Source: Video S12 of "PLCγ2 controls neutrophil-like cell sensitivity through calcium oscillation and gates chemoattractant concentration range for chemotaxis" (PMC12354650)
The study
The authors use human neutrophil-like HL60 cells, differentiated with DMSO, to ask what the phospholipase PLCγ2 does in calcium signalling and in responses to chemoattractants. They compare control cells (CTL) with cells in which the gene is stably knocked down (plcg2kd).

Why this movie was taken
It is the migration assay. Cells are loaded on one side of a fibronectin-coated 4-µm EZ-TAXIScan chamber and can crawl across a flat terrace. Transmitted-light images, with no fluorescent marker. Montage of 14 panels: CTL in the left column, plcg2kd in the right. Row 1: no gradient. Rows 2-3: fMLP; rows 4-5: SDF-1α; rows 6-7: LTB4. In each pair the upper row has a 0.1 nM source and the lower row 100 nM. Within each panel, chemoattractant concentration is zero at the top edge and highest at the bottom edge. Methods give one image every 30 s for 30 min at 37°C; the file has 40 frames and no clock, so its exact time span is unsure. No scale bar is given.

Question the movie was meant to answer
How do control and knockdown cells move with no gradient and in gradients of each chemoattractant at the two source concentrations?

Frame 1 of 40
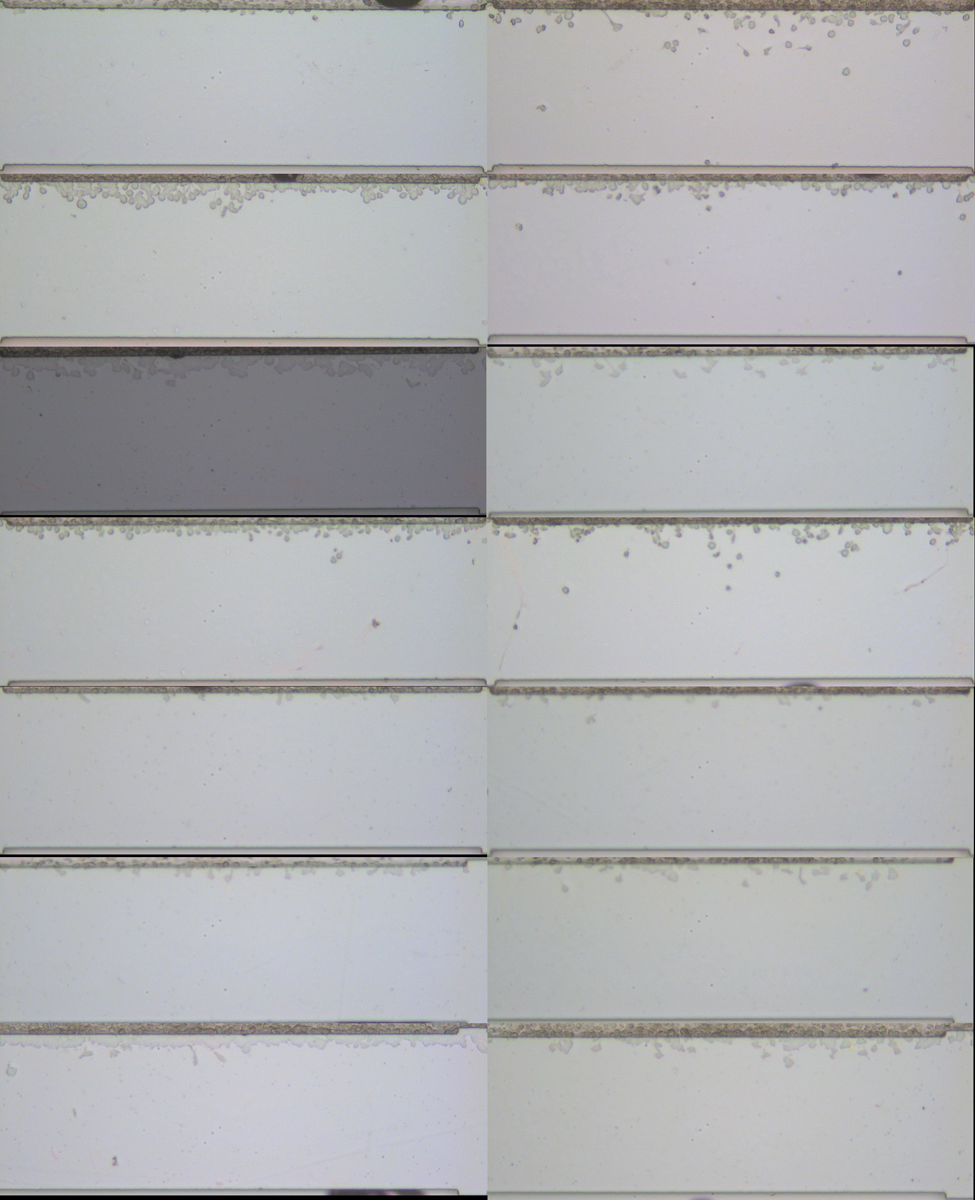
Differentiated HL60 cells stand in for neutrophils here, lined up at the zero-chemoattractant edge of a fibronectin-coated terrace only 4 µm deep, shallow enough to flatten them slightly. In neutrophils, fMLP, SDF-1α and LTB4 act through Gi-coupled receptors (FPR1, CXCR4 and BLT1). Gβγ signalling drives PI3K and Rac, which build an actin-rich front on the side facing more ligand, while RhoA and myosin II retract the rear. Phospholipases also cleave PIP2 into DAG and IP3, and IP3 releases stored calcium. PLCβ is the classical GPCR-linked form, so the experiment asks whether losing PLCγ2 changes movement, and whether that depends on ligand or dose.

Most cells are still at the start, packed along the loading edge with the terrace ahead nearly empty. Control cells facing 0.1 nM fMLP or SDF-1α are mostly round and discrete, whereas those facing 100 nM fMLP are already flat and irregular, and those facing 100 nM LTB4 already form a flat, continuous margin, probably because receptor signalling has begun to drive spreading. The starts are uneven: some knockdown cells already lie well onto the terrace without a gradient and at 0.1 nM SDF-1α, as do a couple of controls in 100 nM LTB4, while few control cells have entered without a gradient. One frame cannot separate early crawling from loading differences, so later displacement must be judged against these positions.

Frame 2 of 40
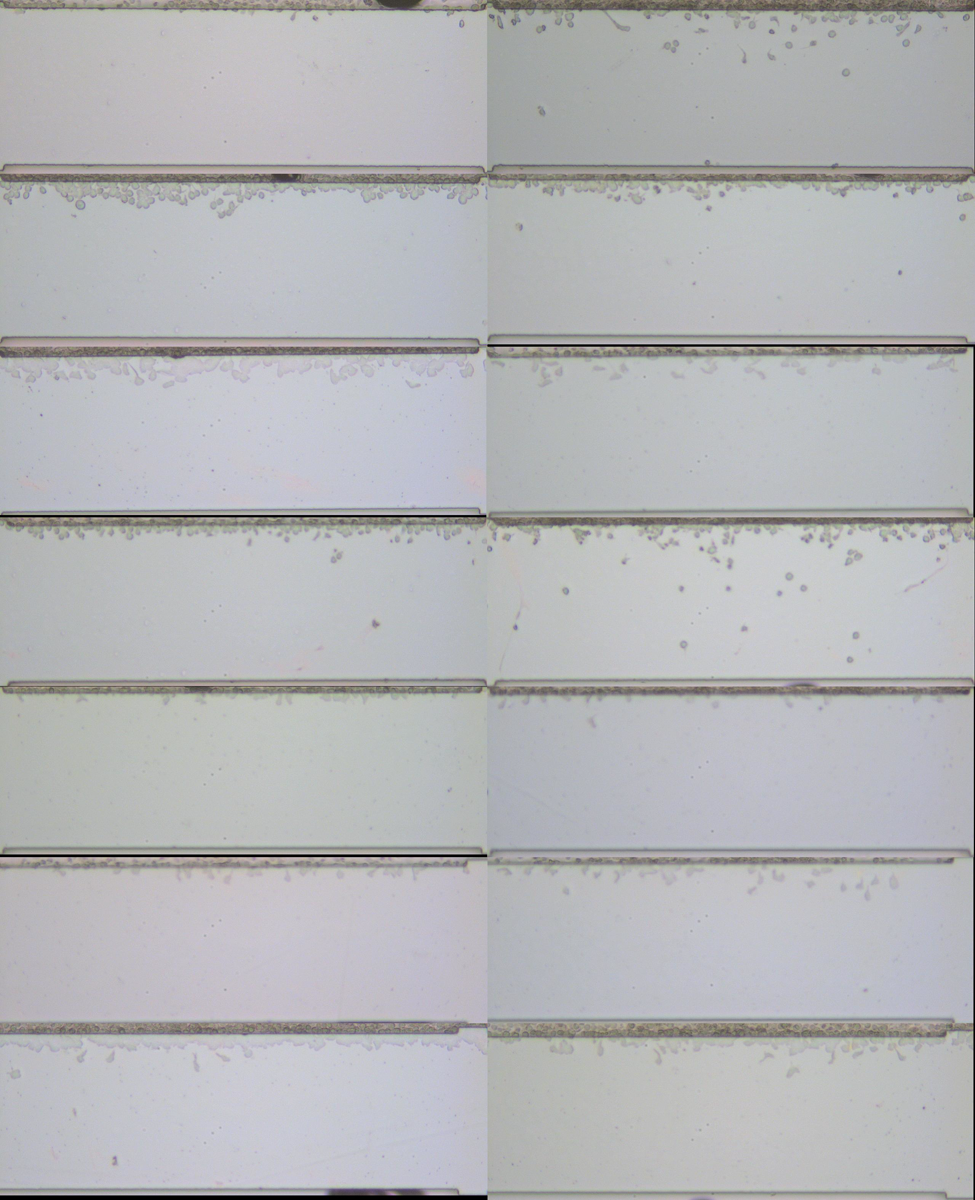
Two kinds of movement now separate: active crawling at the loading edge and what looks like passive transport. In the 0.1 nM SDF-1α chamber, several round knockdown cells appear far across the terrace within one interval. They show no obvious leading edge or tail, and neighbouring crawlers advance only about a cell length or less, so residual flow probably carried these weakly attached cells. Their position should not be read as enhanced chemotaxis, and knockdown cells already out there at the start may have arrived the same way.

Control cells facing 100 nM fMLP stay flattened, and some now extend from the crowded edge, one trailing a narrow tail. This fits actin-driven protrusion at the front with slower rear release, although a change in illumination exaggerates the contrast. A few cells of both genotypes also elongate or edge forward in 100 nM LTB4, so PLCγ2-depleted cells can still change shape. Control cells without a gradient barely change.

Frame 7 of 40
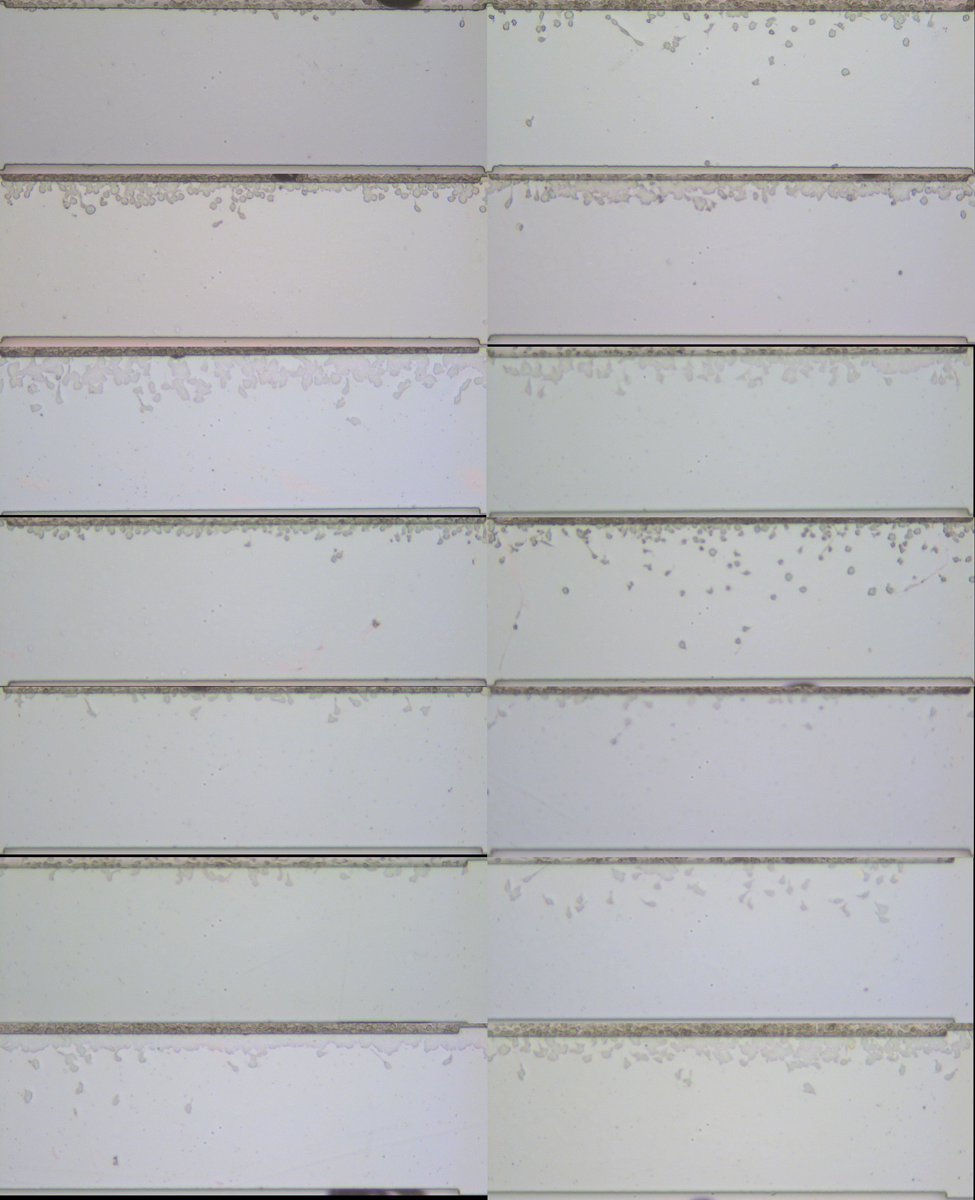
The cells are moving from spreading to directed crawling, and PLCγ2 depletion does not prevent either. In 0.1 nM LTB4, polarized knockdown cells leave the edge singly and move several cell lengths toward the source, while controls mostly stay near the start; the knockdown cells began slightly ahead, so this is not yet a clean genotype effect. In 100 nM LTB4, a few control leaders pull clear, while most knockdown cells form a broadening flat band with fewer leaders.

In fMLP, knockdown cells at both doses flatten into a nearly continuous margin, probably through Rac-driven lamellipodia and integrin adhesion to fibronectin. Controls at 100 nM also advance, some with thin tails. Few cells of either genotype enter in 100 nM SDF-1α.

In 0.1 nM SDF-1α, more knockdown cells enter, but many of the far, round cells now hold position, supporting earlier passive transport. Ungraded knockdown cells also shift, so some motility needs no gradient; ungraded controls barely move.

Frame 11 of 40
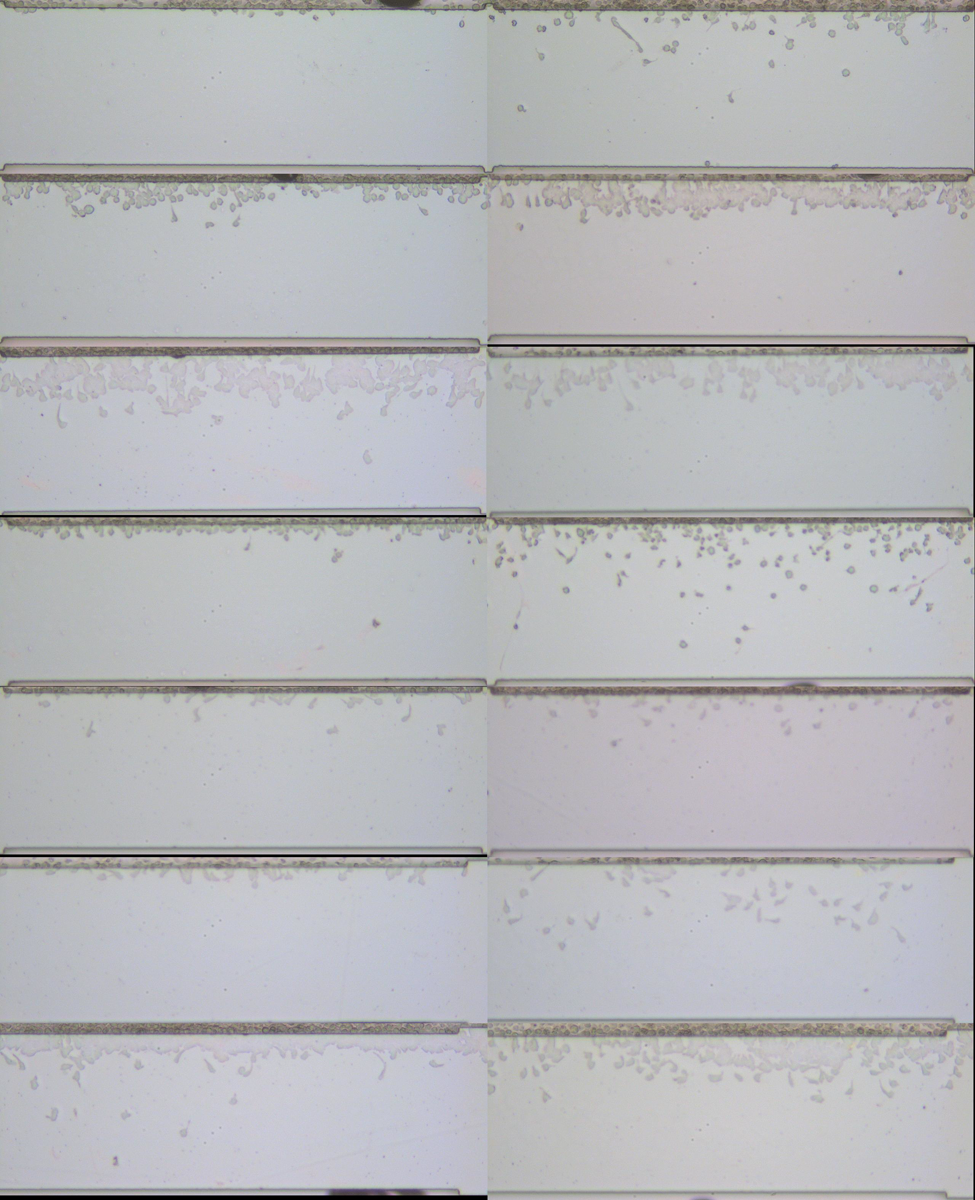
Recruitment is now catching up behind the first leaders, and the knockdown cells show that PLCγ2 is not essential for polarized crawling toward LTB4 or fMLP. In 100 nM LTB4, many knockdown cells now separate from their flat band as discrete crawlers, so their earlier shortage of leaders was partly a delay. Several free control leaders keep advancing, but one cell held by a long, curved tail gains little ground, suggesting that slow release of rear adhesions, normally driven by myosin II, limits its speed.

In 0.1 nM LTB4, knockdown leaders advance modestly while controls remain near the edge. Both genotypes push forward in 100 nM fMLP, and the knockdown margin also deepens at 0.1 nM. In 100 nM SDF-1α, a few control leaders step forward and then slow, while more knockdown cells enter.

The far, round knockdown cells in 0.1 nM SDF-1α stay put. Without a gradient, one outlying knockdown cell moves back toward the loading edge while a tailed one crawls outward, as expected of undirected movement.

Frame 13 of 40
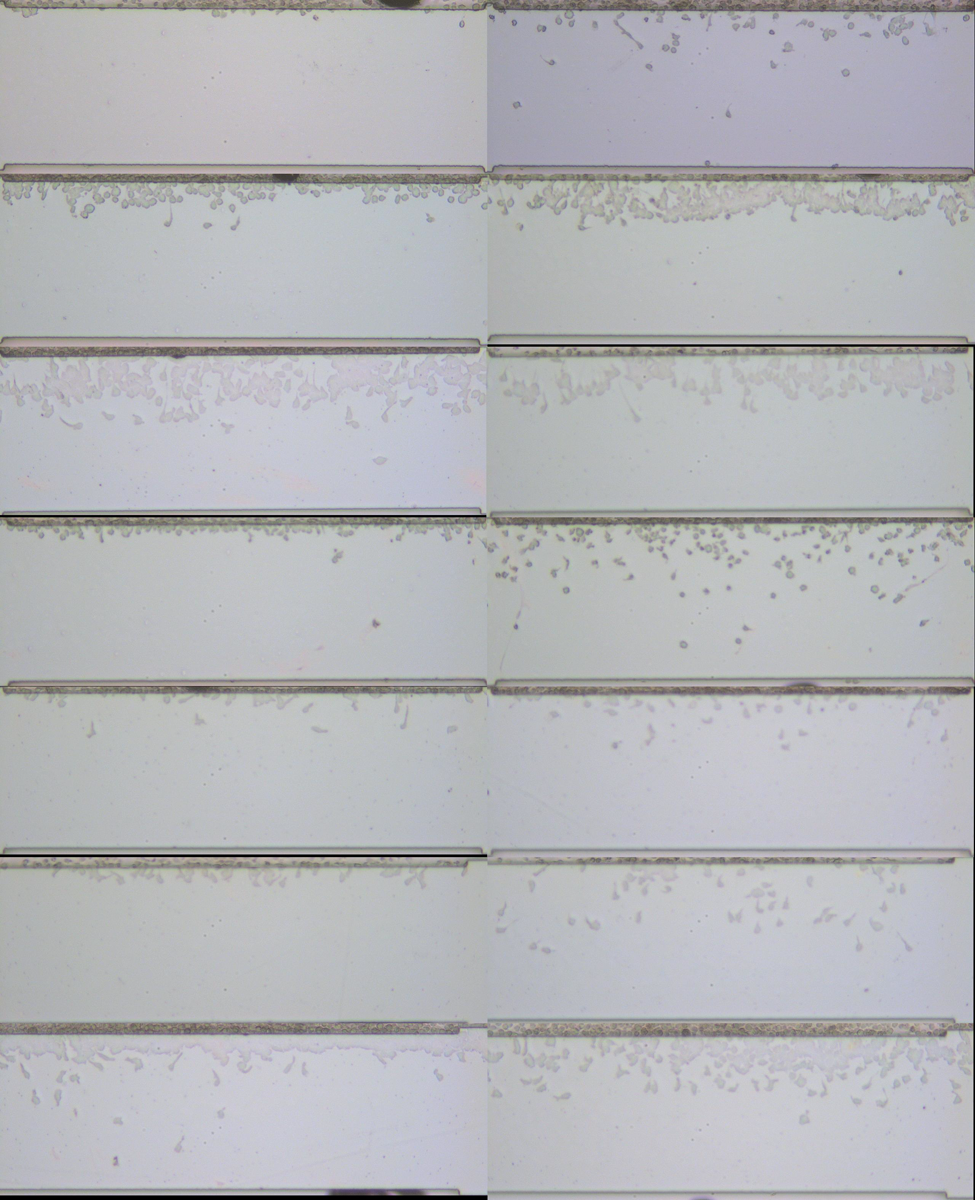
The cells are crawling at very uneven rates, and polarity alone is not buying them distance. In 100 nM SDF-1α, control leaders keep changing shape but gain little ground. One resolves from a branched form into a single body with a trailing tail, another turns sideways, and a third stays stretched back toward the edge. Competing fronts and slow rear release probably waste their protrusive effort. Several knockdown cells there move forward about a cell length, so PLCγ2 depletion has not blocked this response.

In 100 nM LTB4, leaders of both genotypes advance and more knockdown cells loosen from the band. In 0.1 nM LTB4, knockdown leaders edge onward while controls stay spread and branched at the edge, able to protrude but not to leave it. The fMLP fronts change only modestly.

Without a gradient, the outward-crawling knockdown cell keeps going on a short tail while the returning one gains a little more ground backward, which strengthens the case for random motility.

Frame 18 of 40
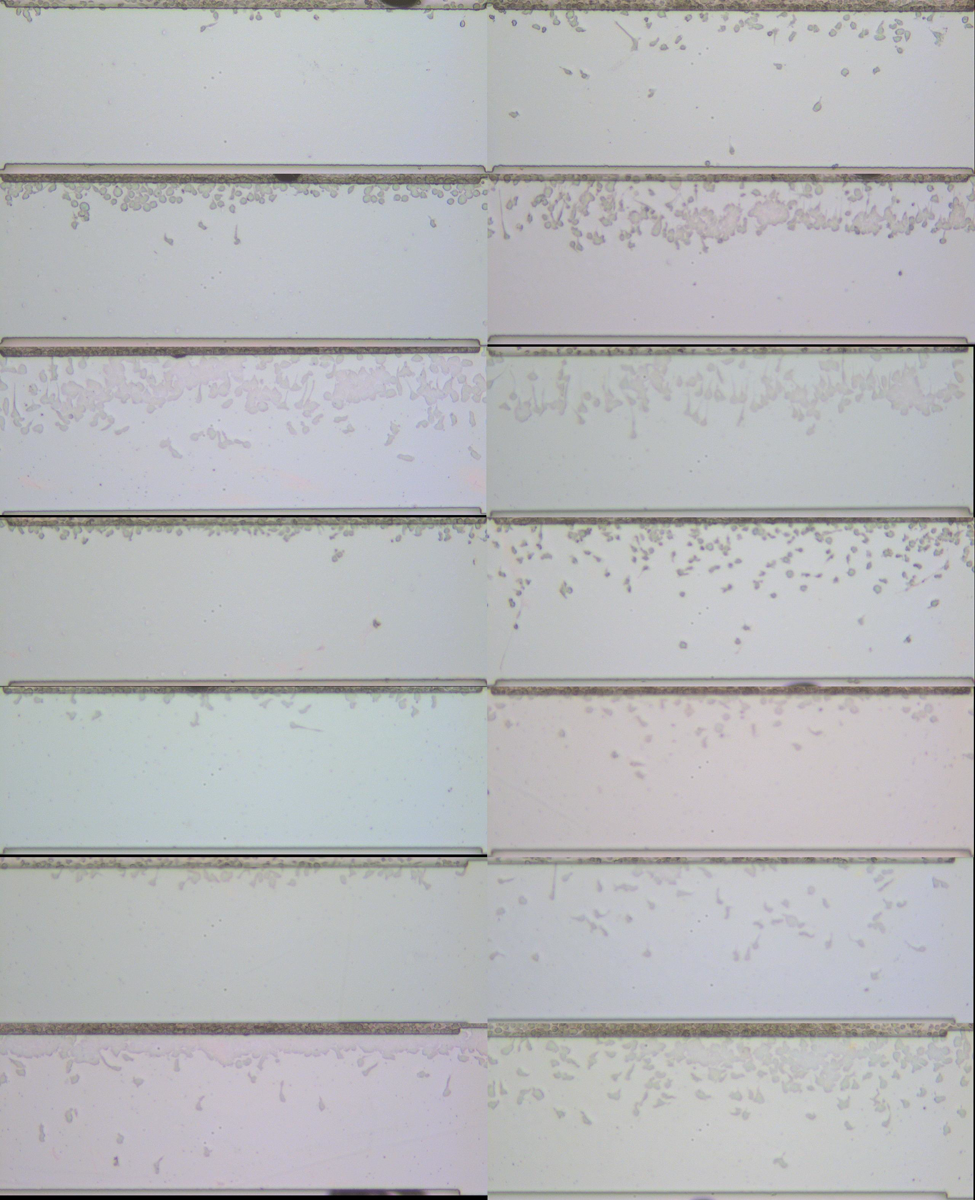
The PLCγ2-depleted cells facing 0.1 nM fMLP are turning from an edge-bound sheet into a travelling front. Their flattened band moves toward the source, breaks into clusters and single crawlers, and leaves a looser zone of separate, sometimes tailed cells behind it. Adhesion, protrusion and rear release are therefore all working, while most controls at this dose stay packed at the edge. In neutrophils, fMLP triggers LTB4 secretion that recruits followers; such relay could help here but is not shown.

The difference is not uniform. In 100 nM fMLP, control leaders pull clear and remain farther out than knockdown cells, many of which are stretched on long tails, perhaps because rear detachment is slow. In 100 nM SDF-1α, knockdown cells gain ground while a control leader elongates sideways. Leaders of both genotypes advance in 100 nM LTB4.

Without a gradient, the outward-crawling knockdown cell keeps going and others shift, suggesting raised basal motility that may contribute to low-dose advance.

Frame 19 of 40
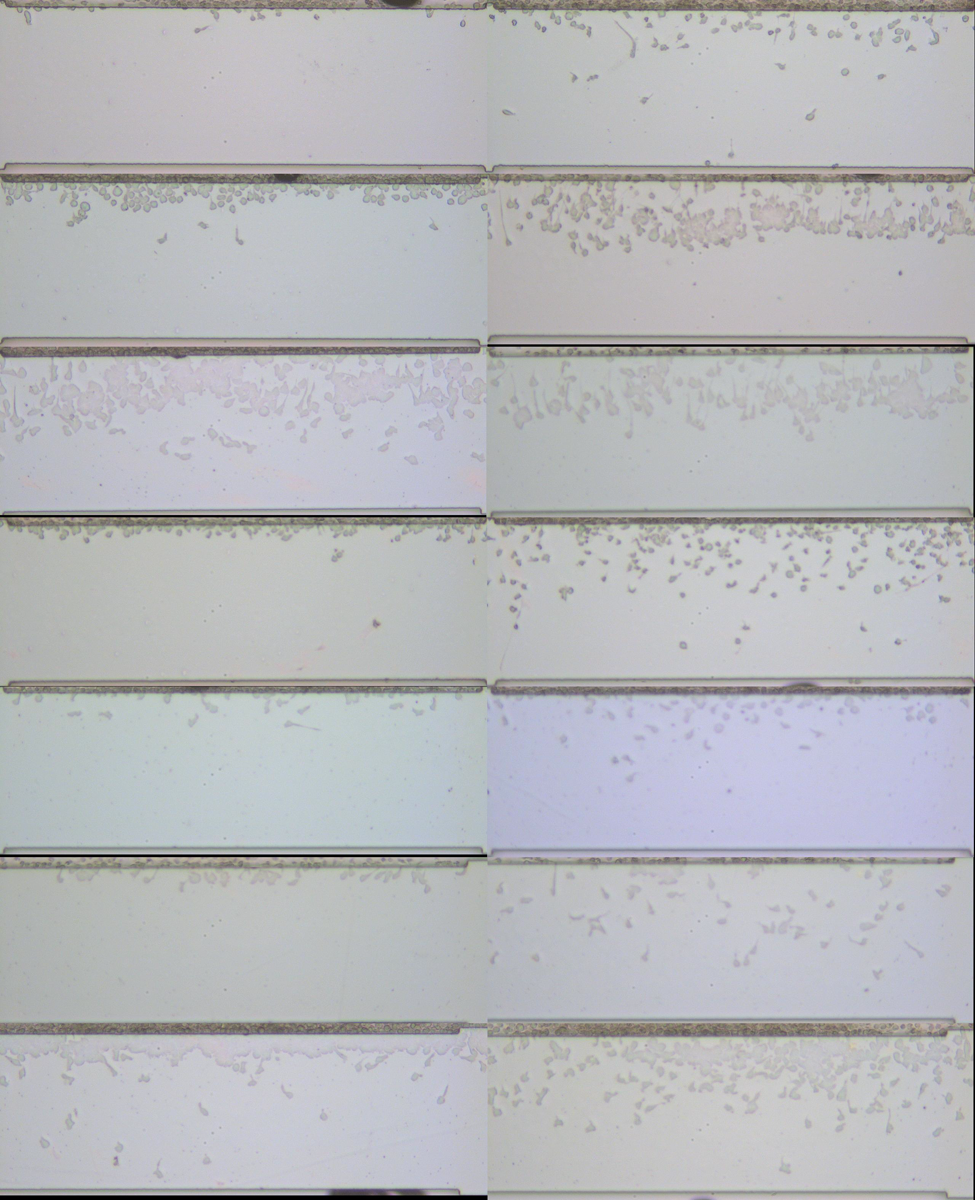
Over this single interval the cells remodel their polarity more than they gain ground, as expected when protrusion cycles faster than rear release lets the body move. In 100 nM SDF-1α, PLCγ2-depleted leaders lengthen, bend or turn across the gradient, and most advance less than a cell length. The front probably keeps being rebuilt there while steering stays loose. A control leader at this dose still lies sideways on its tail, so poor alignment is not unique to the knockdown. A small round body newly far ahead of the knockdown cells was probably carried by flow, not chemotaxis.

In 100 nM fMLP, a few knockdown cells edge ahead on stretched tails, while controls keep their lead. LTB4 leaders of both genotypes make only small steps. The farthest round knockdown cells in 0.1 nM SDF-1α mostly hold position, whereas the ungraded outward crawler continues, again showing movement without a gradient.

